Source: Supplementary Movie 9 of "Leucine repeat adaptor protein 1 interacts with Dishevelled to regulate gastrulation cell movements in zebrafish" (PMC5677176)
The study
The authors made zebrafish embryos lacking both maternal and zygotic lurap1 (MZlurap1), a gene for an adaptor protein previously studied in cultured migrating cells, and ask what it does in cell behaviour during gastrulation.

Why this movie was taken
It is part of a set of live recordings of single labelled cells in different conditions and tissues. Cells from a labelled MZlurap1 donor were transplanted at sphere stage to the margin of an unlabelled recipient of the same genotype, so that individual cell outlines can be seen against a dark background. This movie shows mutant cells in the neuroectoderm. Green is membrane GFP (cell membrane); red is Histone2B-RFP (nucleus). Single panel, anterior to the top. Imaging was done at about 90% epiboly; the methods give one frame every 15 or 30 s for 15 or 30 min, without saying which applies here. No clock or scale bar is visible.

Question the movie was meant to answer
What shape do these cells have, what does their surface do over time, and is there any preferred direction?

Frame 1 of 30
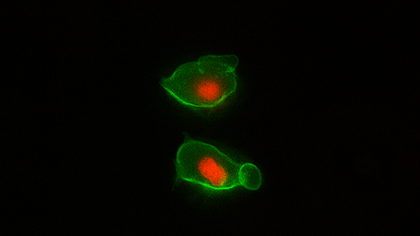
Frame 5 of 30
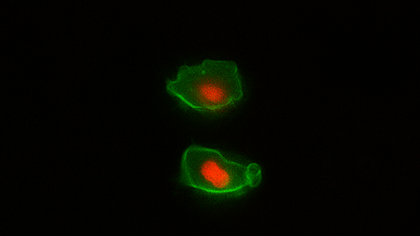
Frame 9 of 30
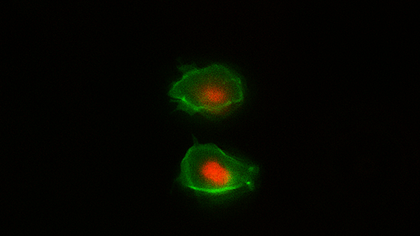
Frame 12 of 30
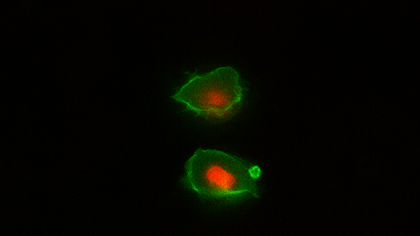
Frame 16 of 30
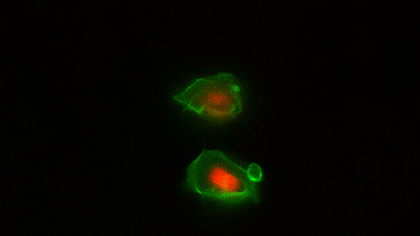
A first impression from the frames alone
The two separated cells may bleb nearly in step. Seen: the posterior cell's bleb peaks fall at about frames 1, 5, 10, 15, 21 and 27. The anterior cell's main bulges or blebs fall at about 1, 5, 10, 14, 20 and 28, each within one frame of a posterior peak. Both cells are also quiet around frame 9 and frames 24-26. My notes called the rhythms separate because the pauses differed, but the full list fits better than that. Against it, the anterior cell has extra blebs at 6-7 and a lobe at 11. With a rhythm of about five frames, a one-frame match is often chance. Inference: unlabelled cells between them might transmit a shared mechanical or interstitial-pressure signal, or shared focus shifts (frames 9-10) might make events look simultaneous.

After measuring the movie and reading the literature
Two cells bulge roughly together, possibly by chance
In one film of one pair of zebrafish cells, five of five later bubbles on one cell fell within one frame of a bubble on the other, but both cells bubble so often that chance is the likeliest reason.

The deciding test, repetition in other blebbing pairs, cannot be run: none of five other movies opened has one. What follows rests on one pair and five timed events.

Two labelled MZlurap1 neuroectoderm cells lie one above the other, nuclei about 80 pixels apart. The posterior cell repeatedly inflates a thin-walled sphere at its right end that shrinks to a bright knot, peaking at frames 1, 5, 10, 15, 21 and 27. The anterior cell is less regular: a bulge at 5, blebs at 6, 7 and 10, a lobe at 11, large blebs at 14 and 20, and a small lasting lobe at 28-30.

The reader's matches are there: 5 of 5 posterior events after frame 1 lie within one frame of an anterior bleb birth, though 4 of 5 by area maxima and only 1-2 of 5 in the same frame. But 16-18 of 29 frames lie that close to an anterior event, so matching is easy. Chance probabilities run from 0.007 to 0.24 with the definition used, and the lists were made after viewing.

Hand-scored areas correlate at 0.36 (shift p=0.10), less than at a five-frame offset, 0.45. Agreement is 0.49 in the first half and 0.11 in the second, and 0.16 without frame 1 and the shared quiet frames. Automatic traces range from 0.08 to 0.52. In simulation jittered synchrony reaches 0.36 in 59% of runs, independent similar cells in 11.5%.

Some results go against chance. Removing each cell's nuclear shift and sharpness raises the correlation to 0.56 (p=0.033), though removing only common shift gives 0.31 (p=0.067). The nuclei do step together in x (0.49), notably at frames 9-10, so shared motion is not wholly excluded; body sharpness is unrelated. Four non-blebbing pairs gave -0.07 to 0.38 with the same measure.

The paper calls the blebs random in direction and, in the parts read, compares no timing between cells. If the recording is 30 s for 15 min, the cycle is about 2.5 min (inference). PMC4632591 describes expansion in 10-30 s and retraction in 1-2 min, then restart, so two identical mutant cells may well share a similar pace.

My judgement: independent cycles overlapping by chance 78%, real coordination of this pair 14%, shared motion or focus 8%. The blebs and near-matches are seen; pressure or mechanical coupling is untested.

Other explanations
1. Real coordination of this pair (about 14%). For: the 'against' list above. Against: one pair, no consistent leader, only 1-2 of 5 in the same frame, mismatch late. Mechanism (pressure, tissue pull, signal through unlabelled cells) is wholly untested; no such quantity is visible.
2. Shared stage or focus movement as main cause of the match (about 8%). For: nuclear x steps correlate (0.49), with the largest at frames 9-10 (+2.1, +4.5 px), where both cells bleb; bleb areas correlate with own nuclear shift (0.36, 0.52). Against: sharpness of the two bodies is unrelated (0.04) and does not predict bleb area (-0.15, -0.20); removing these terms does not abolish the correlation (0.31-0.56); blebs are visibly inflated spheres. No static landmark was found to separate stage from cell motion.
3. Segmentation artefact as the whole effect: rejected, since hand scores agree in sign, but its strength depends on threshold.

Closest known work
Nearest: PMC4632591 (opened, passages): blebbing as an oscillatory expansion and retraction over 1-2 min. Same: minutes-scale repeating blebs. Differs: a model of single blebs; no timing between cells. Left as new: only the near-coincidence in this pair, which is not established.
PMC5010735 (opened, passages): zebrafish mesendoderm cells form blebs and actin protrusions. Differs: other tissue, and the passages read do not time one cell against another.
PMC12273642 (opened, opening passages): Hoxb genes control blebbing; the synchrony discussed is of ingression.
PMC9337749 (opened, one passage): bleb growth in tens of seconds.
PMC2994655 (abstract only): membrane-cortex attachment and blebs.
Searches for synchronous or coordinated blebbing showed no such report among the titles and openings returned.

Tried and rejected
Within-frame opening residual: misses plain blebs. Threshold 60: segmentation fails. Focus as sole cause: sharpness unrelated between cells. First control-pair run crashed at Movie 12, which has one complete cell; redone with seeded nuclei on four movies. Blind scoring and replication: cannot be done here. 'Not real' refers to the claimed synchrony, which is not distinguished from chance; the blebs are real.

